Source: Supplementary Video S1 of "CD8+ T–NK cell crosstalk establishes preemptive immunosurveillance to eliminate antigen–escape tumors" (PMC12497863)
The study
The authors ask how CD8+ T cells and natural killer (NK) cells affect each other in anti-tumour immunity, using T cell transfers in mice and co-cultures of purified primary mouse lymphocytes.

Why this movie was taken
It belongs to the live imaging of T and NK cells placed together without tumour cells, probably on fibronectin-coated glass (also used: a nanofibre scaffold). Red: membrane-labelled CD8+ T cells, probably activated beforehand. Purple: NK cells, described as naïve, labelled with a lipophilic membrane dye. The dyes mark which cell the membrane came from, not activity; magenta can appear where the two signals overlap. The dye names differ between methods and results. Single-panel laser scanning confocal time-lapse, 60x oil objective; about 104 frames. Frame interval, duration and scale are not given.

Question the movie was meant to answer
How do CD8+ T cells and NK cells behave when they are near each other, and what, if any, physical interaction occurs between them?

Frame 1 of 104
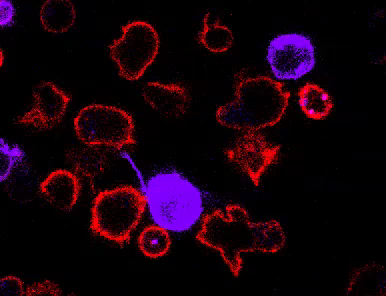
Two cytotoxic lymphocyte types share an adhesive surface here with no tumour target, so any contact is between the killers themselves. CD8+ T cells, probably activated, crawl by cycling actin and integrin adhesions; NK cells survey neighbours through brief contacts, weighing activating against inhibitory receptors. Each carries its own membrane dye, so the experiment can ask whether they ignore each other, adhere, or exchange membrane, as lymphocytes are known to do by trogocytosis, nanotubes or vesicles.

At the start the T cells are alive to the substrate: several are lobed or drawn into points, as in crawling cells, while others are round. The central NK cell is round-bodied but already engaged. It abuts a large T cell and a small round one, and a thin NK-labelled process runs from its side to the lower edge of another T cell. This could be a filopodium, a membrane nanotube or a tether left as two cells parted; one frame cannot say which cell made it, or whether its tip is attached.

Two small T cells also carry NK-dye puncta, at the rim in one and centrally in the other. That suggests earlier membrane transfer, though adherent debris or leaked dye could look alike. The NK label nearly fills the central cell, probably from internalised dye plus detector saturation.

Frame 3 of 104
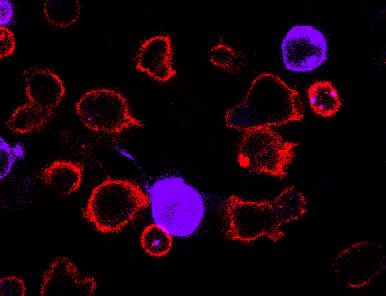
The central NK cell is holding some T cell contacts while others loosen. The small round T cell stays against it, and the larger neighbour still touches it, now drawn to a point at the junction. This suggests real adhesion, probably integrin-based, rather than chance crowding. By contrast, the lobed T cell on its other side has crawled off, opening a clear gap.

The NK-labelled process is thinning. Its distal piece remains, but the stretch nearest the NK cell has almost vanished, while the T cell it reached has shifted away and its edge no longer meets the tip. The tip first moved with that T cell, then stayed behind, as expected of a stretched tether that lets go; whether it broke or left the focal plane is unclear.

NK-dye puncta stay with both small T cells, including the one that moved, so they are cell-associated rather than loose debris. No new transfer is visible.

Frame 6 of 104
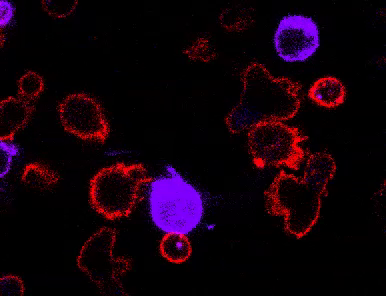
The central NK cell stays put and keeps probing while the T cells move around it. The small T cell slides along the NK cell's underside without losing contact, carrying its NK-dye punctum, so the adhesion must be remade as it moves. The large T cell holds on only through a narrow, folding projection, so that contact is shrinking.

The long NK-labelled process reappears bright, reaching back almost to the NK cell, then swings and fades again. My earlier "letting go" reading was too strong: it probably flexes in and out of the focal plane, and its far end now meets no T cell. A thin process beside the small T cell appears briefly, leaving an apparently isolated fragment, while a blunt protrusion rises on the opposite side, probably actin-driven.

T cells also probe each other. One briefly reaches the other puncta-bearing T cell, then withdraws, and the departed lobed cell crawls up to its T cell neighbours. No new dye transfer is visible.

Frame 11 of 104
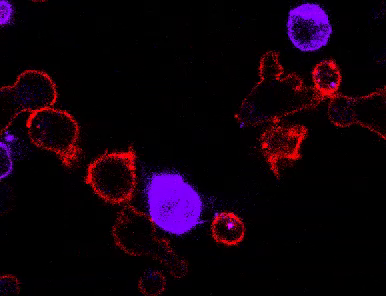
The central NK cell exchanges partners rather than building a lasting synapse. The small T cell that had slid beneath it moves round its flank, and a short NK-labelled spike reaches its rim just before they part (frame 10). One frame later the T cell has pulled away, the spike points at it across a gap, and an NK-dye spot lies at the T cell rim facing the NK cell, beside the older internal punctum. This is probably a membrane tether drawn out as the adhesion failed, and so a candidate for transfer, though a filopodium tip or the earlier loose fragment could look the same.

The large T cell has withdrawn its projection, and the NK protrusion beside it has collapsed to a blunt edge. Meanwhile another lobed T cell, below, crawls up against the NK cell.

T cells do most of the travelling. One extends a broad protrusion to the other puncta-bearing T cell, and an elongated neighbour joins them. The puncta shift inside that cell, suggesting internalised dye carried in vesicles. The upper NK cell remains round and untouched.

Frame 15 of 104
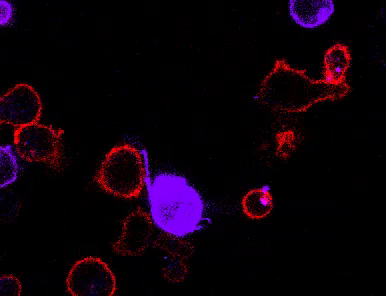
The central NK cell sends a long, flexible process along the large T cell it had let go, so losing broad contact does not end the encounter. The process emerges at the NK shoulder, follows the T cell's flank, arches past its top, then shortens or leaves focus with its tip hooked. Such bending fits a filopodium or nanotube lying along the T cell better than a taut tether; fusion and cargo flow are not shown. The spike on the opposite flank curls back without a T cell attached.

The small T cell keeps leaving, but the spot at its facing rim does not go with it. That spot stays where it was while the T cell moves off (frame 12), so it was a free particle or an NK tip rather than material taken up. In the next frame a larger second spot appears on the T cell's far side, beside the internal punctum, roughly doubling its visible NK dye. Either the cell turned a hidden spot into the focal plane or it gained one; transfer remains unresolved.

Among the T cells, the elongated visitor withdraws, while the broad cell retracts its upper lobe and pushes a projection beneath the other puncta-bearing cell. That cell shows several puncta, probably vesicles moving through focus rather than new uptake, since it touches no NK cell.

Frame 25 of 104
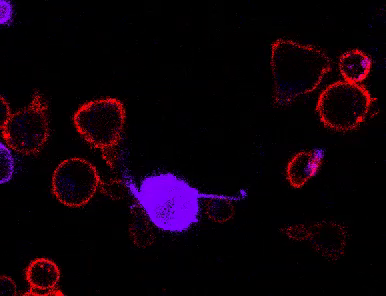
The central NK cell now reaches the small T cell that is leaving it. A process still blurred by focus runs without a visible gap from the NK body to the T cell rim (frame 16), then sharpens with its knobbed tip all but touching that rim (frame 17). This is a candidate nanotube contact, but the T cell's NK-dye spots sit elsewhere on it and do not visibly grow. When the T cell moves off, the process stays, bending at its tip and fading through focus, so it needs no attached partner and is probably a filopodium or an open-ended nanotube. The curled spike is a separate, lower process that loops, then curves toward another small T cell close beside the NK cell.

On the opposite shoulder, a process arches free past the large T cell, then shortens. That T cell crawls away, trailing a narrow projection toward the NK process, perhaps a last adhesion site.

The small T cell carries its NK-dye spots away; they finally smear along one side, perhaps through rotation or movement. A T cell settling into focus briefly touches it at the rim spot, then moves on to the other puncta-bearing cell without clearly acquiring dye. The NK material therefore appears stably held, but its origin remains unseen.

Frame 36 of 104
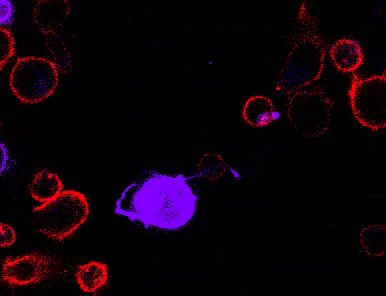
The central NK cell loses its large T cell partners but keeps its processes. The shoulder process first meets the narrow rear of a dim T cell crawling out from the NK cell's side (frames 26-28), then is left behind as that cell moves on, with no bright NK label in its rear. Only afterwards does the process sharpen at full length, bend and fold back to form a loop against its own cell body. It may have been drawn out by the departing T cell, but it stays out without a holder, and its flexibility favours a filopodium or free-ended nanotube over a taut tether.

The opposite process pivots and kinks as a small T cell beside it moves outward from the NK body. That T cell now lies along its path, with NK label entering on one side and emerging beyond the other. The process probably passes over or around it; one focal plane cannot show adhesion or fusion.

The spot-bearing T cell gathers its NK material into a bright cluster partly outside its outline, so some is probably surface-attached, not all internalised. This cluster touches the broad T cell, but leaves with its carrier, without visible hand-over. Elsewhere, a broad T cell arrives and cups a small round one, showing that T cells also engage one another.

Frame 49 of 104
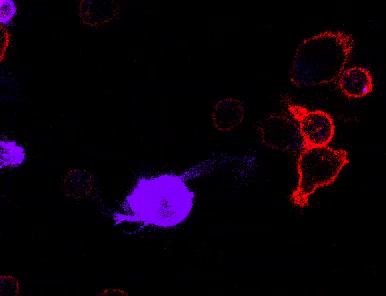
The central NK cell keeps sampling its surroundings with processes that are not holding any partner. The small T cell that lay across one process leaves with no visible NK label, while the process stays and straightens. They were therefore probably only crossing, not fused or firmly bound. The process then broadens into a dim haze, probably from waving or leaving focus. Its tip comes close to another passing T cell, which moves on. The shoulder process on the other side unfolds from its loop, and a second small T cell brushes its base and also leaves. These dim, round passers-by may be above the focal plane and drifting rather than crawling.

The spot-bearing T cell carries its NK material out of view, followed by a dim T cell that touches it but shows no pickup. For several frames only one of its two spots is visible, then both return with no NK cell nearby (frame 46), so rotation alone can double the dye seen in one plane. The other puncta-bearing cell loses one large T cell neighbour and keeps its rim spot.

T cell contacts last longer here: the cupped pair travels off together, its larger member brushing the NK cell at the field edge on the way (frames 42-43) without visible label transfer, and an arriving cluster stays joined while one member extends, then retracts, a long projection.

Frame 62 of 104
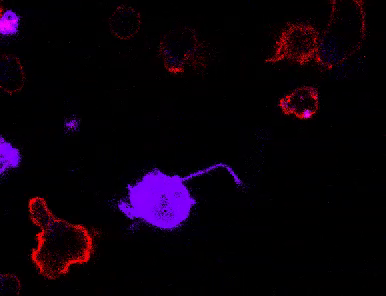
The central NK cell keeps exploring without a T cell partner. The process that had blurred sharpens from haze into a thin hooked strand, supporting focus or waving rather than true broadening. A dim patch beyond the hook condenses briefly to a spot, then fades; whether it is the strand's out-of-focus end or a separate fragment is unclear. The shoulder process extends, swings outward, then shortens to a stub or leaves focus, with no T cell attached.

A small round particle carrying both labels meets the shoulder process at its bend (frame 57), is next seen along it and near its tip, then leaves (frame 60) with both labels still present. It is probably a vesicle or cell fragment bearing membrane from both cell types; whether the process held and carried it or it merely drifted past is unclear. Its origin is unseen, so free material could also label T cells.

The puncta-bearing T cell loses its T cell neighbours but keeps and rearranges its NK-derived spots while becoming lobed, so retention needs no continuing contact. The clustered T cells travel together, then leave focus. Another T cell crawls in on broad lobes without reaching the central NK cell. The NK cell at the field corner gains T cell signal near a T cell at the field edge: contact or overlap, not proven transfer.

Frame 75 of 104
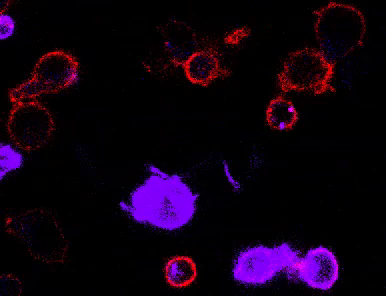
One T cell now acquires NK-labelled material from a free particle. The lobed T cell crawls up to the NK cell at the field edge, trails a narrow rear that stays against it as the front advances, then detaches. Its front meets the double-labelled particle that had passed along the central NK cell's process (frame 70), and a patch of NK label then stays on its rim as the cell moves. This looks like capture of a vesicle or cell fragment, though sticking is not uptake. A second T cell follows and touches its rear.

The central NK cell's shoulder process touches passing T cells briefly. Its tip overlaps a ruffle of the lobed T cell (frame 67), which moves on without visible NK label there, then reaches the rim of the second T cell for a single frame (72). The hooked process on the other side looks severed, but a faint arc intermittently joins the distal piece to the body, so it is probably bowed out of focus. A new stub rises on the NK shoulder.

Two joined NK-labelled cells arrive quickly, probably drifting, with T cell label at their junction and along one rim; a T cell nearby already contains NK dye. Both suggest earlier exchange in either direction, or dye overlap. The puncta-bearing T cell rounds up beside another T cell, still keeping its spots.

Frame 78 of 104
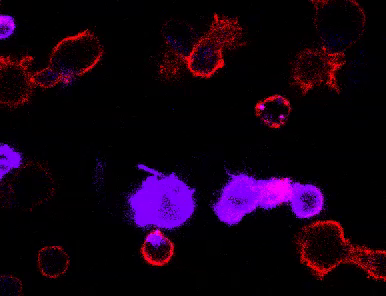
The central NK cell gains a T cell partner that already carries NK dye. This small round T cell moves up, its internal patch turning to face the NK cell before they meet, then draws into a point where they touch. The dye therefore did not come from this contact. The patch may be vesicles polarising toward the junction, as in immune synapses, or the cell may simply have rotated.

The joined NK cells move up beside the central one, and the leading cell pushes out a blunt lobe, so at least one is active rather than only drifting. The strongly double-labelled region between them enlarges, suggesting a third body wedged there, perhaps a T cell or fragment; overlap or membrane mixing remain possible. A T cell approaches the cluster.

The lobed T cell advances while its captured NK patch slips from the rim to the neck, consistent with rearward surface flow or adhesion to the substrate, so uptake is still unproven.

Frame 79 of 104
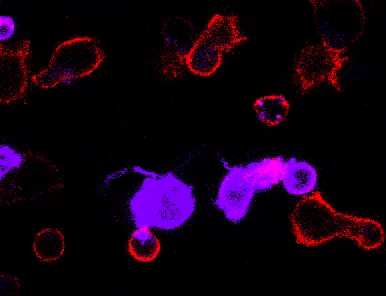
The approaching T cell now makes contact with the NK cluster. It draws its front into a strongly labelled point that meets the round NK cell, while the rest of it trails behind through a narrow neck. No membrane crosses that neck, so this is probably one polarised cell with a uropod-like rear rather than two. The NK cluster shifts the same way, as does a lone round T cell elsewhere, so fluid flow may have helped, but the pointed front suggests local adhesion. No dye passes visibly.

The cluster bends without coming apart, so its members are firmly attached. The double-labelled segment keeps its place between two distinct NK bodies, favouring a third body there.

The small T cell slides along the central NK cell with its dye patch still at the contact. That favours an anchored or polarised patch over chance rotation. The new stub on the NK shoulder now meets a curved arc beyond it, so that strand may bend through the focal plane, although the arc could instead be the older process of the same side. This says nothing about the hooked process on the other flank.

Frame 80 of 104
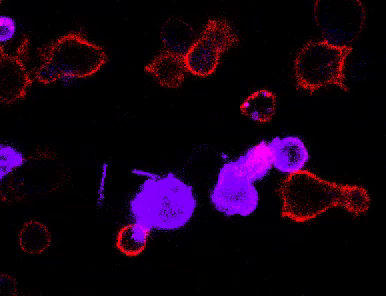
The T cell consolidates its hold on the NK cluster: its pointed front flattens into a broader contact along the round NK cell's underside, while its neck widens and the rear draws closer. This fits adhesion spreading and actomyosin pulling the rear forward. No NK label enters the T cell.

The cluster pivots intact, and its lower NK cell retracts its blunt lobe and rounds up. That cluster, the lone T cell, the puncta-bearing T cell and the central NK cell's small partner all shift roughly the same way, while spread cells stay put, so flow probably moves the weakly attached ones. The small T cell's slide, then, need not be active crawling. It still keeps its dye patch at the contact, now seemingly continuous with the NK body, which suggests a firm local attachment; an NK protrusion overlapping the T cell could look the same.

The stub on the NK shoulder is again separated by a gap from the far piece, now straight. An out-of-focus stretch, a break or two separate processes could each explain it.

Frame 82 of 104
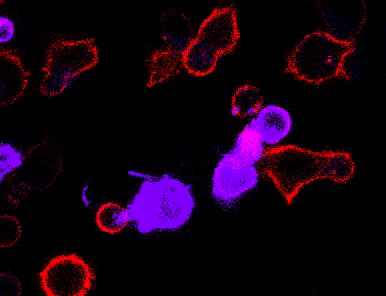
The T cell beside the NK cluster loses one contact and makes another, so its grip on the round NK cell was less secure than I said. As the cluster pivots, a narrow gap opens at that contact. The T cell then pushes a broad, dim front into the notch between the double-labelled segment and the lower NK cell, while its side is drawn to a point, probably a retraction site. Reaching a new site suggests active protrusion, though drift may have helped.

The cluster's rotation brings the round NK cell against the puncta-bearing T cell. Its spots predate this contact, so it is not their source; one now lies near the junction, perhaps only because the cell turned.

The small T cell swings around the central NK cell's flank with its dye patch facing the NK cell throughout, now at a narrow bridge. This strengthens the case for a local tether, but not for fusion. The far piece of NK process bends and shifts outward while the shoulder stub holds its place, so the two move independently, as after a break or if they are separate processes.

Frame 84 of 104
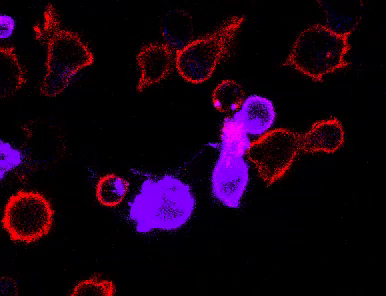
The small T cell leaves the central NK cell but keeps its NK-dye patch. The bridge opens first, then the T cell moves away with a compact patch apparently inside its outline. So the tether I favoured was weak, brief or only overlap. The patch is about as large and bright as before they met, so this shows retention rather than new transfer. Other round cells shift the same way, so flow may have helped detach it.

The NK cells now seem to reach toward each other. A spike on the cluster's flank lengthens, and a faint beaded strand arches between it and the central NK cell, leaving the flank that bore the hooked process. This could be a nanotube or two meeting filopodia; continuity is unproven. The shoulder stub and the far piece fade together, so focus could still account for their gap.

The T cell beside the cluster briefly ruffles, then holds the double-labelled segment while its neck narrows, as in a polarised crawler. That segment stretches along this contact without its double-labelled area growing, which is a change of shape rather than evidence of dye spread.

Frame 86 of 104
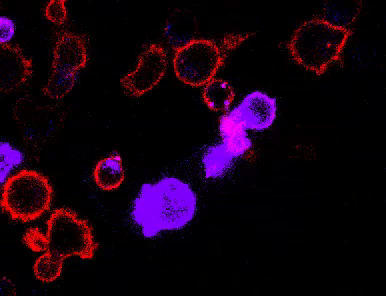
The T cell beside the NK cluster lets go without visibly taking up NK label. Its narrow neck parts, and the far body closes into a complete round outline while the near body shrinks to a small ring still touching the double-labelled segment. Both then vanish, leaving only faint T cell signal at the contact. They probably lifted out of focus, though damage is not excluded. My single polarised cell was probably two T cells in contact.

The NK strand toward the central cell becomes clearer, then fades to scattered signal as the lower NK cell blurs and swings that way. The shoulder stub and the separate far piece reappear and disappear too, so focus changes affect both; an NK-NK bridge stays unproven.

The small T cell keeps its dye patch, now turned away from the NK cell, so the patch needs no contact to persist. The puncta-bearing cell separates from the round NK body but keeps a short bridge to the double-labelled segment. It again shows three spots, as it did before it met the cluster, so this contact need not have added one. A group of T cells arrives together below.

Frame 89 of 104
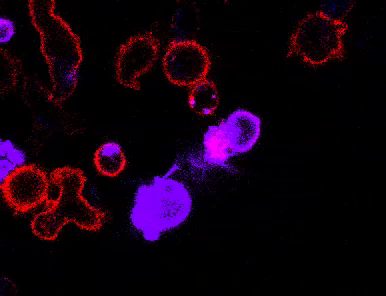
The central NK cell now reaches toward the NK cluster with a short, straight process. It appears abruptly, holds its angle and points into diffuse NK signal left as the cluster's lower cell dissolves into haze. That cell has probably tilted out of focus, though lysis is not excluded. The process and haze do not visibly join through a defined strand, so an NK-NK nanotube remains unproven. The double-labelled segment stays firmly attached to the round NK cell and looks more compact, but this adds no evidence of transfer.

The puncta-bearing T cell breaks its bridge to that segment and keeps all three spots. They shift around its rim together, so the cell probably rotated and holds them stably. The small T cell likewise holds its NK patch as a cap facing away from NK cells.

T cells remain the more mobile partners. The T cell that captured the particle opens its narrow neck into a single long body and still carries faint NK dye near its narrower end, so the label has stayed with it since capture and moved rearward. Another lobed T cell wraps projections against the round T cell touching the edge NK cell.

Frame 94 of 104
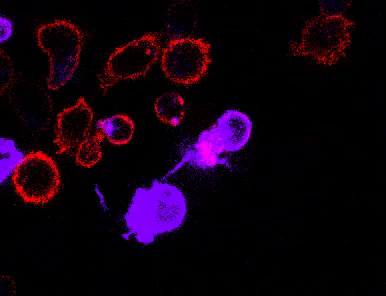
The central NK cell and the NK cluster come closest to a bridge here. Their short stub and haze persist, then a strand sharpens across the gap, broad at the cluster and tapering to the central cell, with NK signal continuous in this plane and clearly above the halo around the cell. Both cells probably contribute to it. It could be two overlapping filopodia or a nanotube; shared membrane or cargo flow is not shown. The separate far piece on the other side flexes again, still with no visible link to its cell.

The lobed T cell leaves the round T cell, balls one projection into a dense knob, then meets the small patch-bearing T cell. That cell's NK patch turns toward it before contact and ends bulging past its outline, a candidate for T-to-T hand-over, but no NK label appears inside the neighbour. The patch also faced the central NK cell earlier, so it may mark a sticky pole.

The puncta-bearing T cell leaves its T cell neighbour with spots retained. The long T cell shortens, keeping its captured NK label in the narrow end, probably a uropod.

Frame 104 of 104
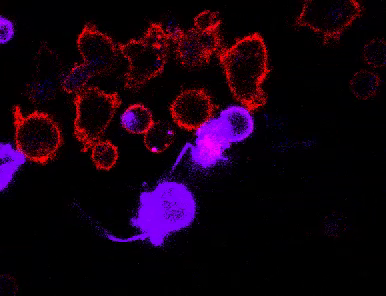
The NK cells still form flexible processes while T cells come and go. A faint strand rooted low on the central NK cell's flank curves up to the formerly isolated far piece (frame 97), then sharpens into one continuous process out to its tip. That piece was therefore not severed, and probably never belonged to the shoulder stub. The NK-NK strand also persists: stub and haze stay joined through most frames, then a sharply kinked strand hangs from the cluster and reaches the central cell before dimming (frames 103-104). Its kink favours slack, overlapping filopodia over a taut nanotube; shared membrane is still not shown.

A T cell arrives at about one NK-cell diameter per frame, so it was probably carried by flow, then slows and spreads against the round NK cell. It advances with its narrowed rear still attached, probably a uropod, without visible NK label. Another T cell comes into focus against the cluster.

The small patch-bearing T cell leaves its neighbour unlabelled, weakening T-to-T hand-over. It next touches the puncta-bearing T cell with its patch facing away, so the patch is no obligatory sticky pole. The long T cell's dye-bearing rear rounds into an oval outline; the link has probably left the focal plane, since this end followed the same cell for many frames, though a second cell is possible. Retention of NK material is clear; direct transfer from an NK cell was never seen.

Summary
CD8+ T cells and NK cells meet here through adhesions that form, slide and fail, probably by integrin binding and actin remodelling. T cells do most of the travelling, although flow probably carries weakly attached ones (frames 78-84, 95-98). The central NK cell stays put and probes. Early on (frames 1-11) it touches several T cells, then loses them. Its long, flexible processes reach T cells for a frame or a few (frames 10, 16-17, 26-28, 67, 72), yet bend and fold without any partner for much longer (frames 25-104). Several small round T cells carry NK-labelled spots or patches: some are present at frame 1 and are retained through movement and changing contacts.

A particle carrying both labels passes along an NK process (frames 57-60) and is captured on the front of a lobed T cell (frame 70). The label slips to that cell's rear and stays with it for at least 20 frames. Joined NK cells arrive with a double-labelled segment (frames 74-75). A small T cell already bearing a patch touches the central NK cell (frames 78-82) and leaves with about as much label as it brought. An NK-NK strand becomes continuous in the focal plane late on (frames 94-103), without proof of shared membrane. T cells also pair and cluster among themselves.

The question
Partly answered. Near each other, T cells and NK cells make repeated, mostly brief contacts, and NK cells extend thin processes along T cells and up to their rims. Such processes fit nanotubes known to link NK cells to other immune cells (PMC3480409), and T cells carrying NK-labelled material fit trogocytosis, described in both cell types (PMC8231098). However, I never saw material pass directly from an NK cell into a T cell. One small T cell's visible NK dye roughly doubles just after it leaves the NK cell (frames 12-13), but the same cell later loses and regains a visible spot with no NK cell nearby (frames 41-46), so rotation could explain it. The clearest gain came from a free particle that already bore both labels. Open nanotubes, cargo flow and functional effects are not shown. Dye leakage, adherent fragments and overlap in one focal plane remain alternatives, and there is no control without NK cells.

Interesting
First, the conspicuous NK patches and spots sit mainly on small round T cells, though other small round T cells have none, and larger spread ones usually show little. The labelled cells may be a less activated or stressed subset that captures or retains material better. This would be unexpected, because activated T cells generally perform more trogocytosis than naïve ones (PMC8231098). Confidence is low to moderate, since few cells are seen. Activation and viability markers, with cell size measured by imaging flow cytometry, would test this.

Second, NK processes persist for many frames without a partner (frames 25-104), so they may be exploratory structures rather than only tethers left by parting cells. In the companion movie, an NK cell that keeps long contact with T cells shows no such long processes in the frames examined, so they may not be needed for contact. I am fairly confident of persistence, not of identity. Actin and tubulin reporters, fast volumetric imaging and NK cells cultured alone would distinguish filopodia from nanotubes.

Third, the double-labelled segment stays attached to NK cells (frames 75-104). It could be a trapped T cell or fragment, or an NK cell bearing T cell membrane, implying exchange in the other direction; the double-labelled particle raises the same question. Confidence is low. Three-dimensional imaging with nuclear labels, lineage-restricted fluorescent proteins and dye swaps would resolve it.

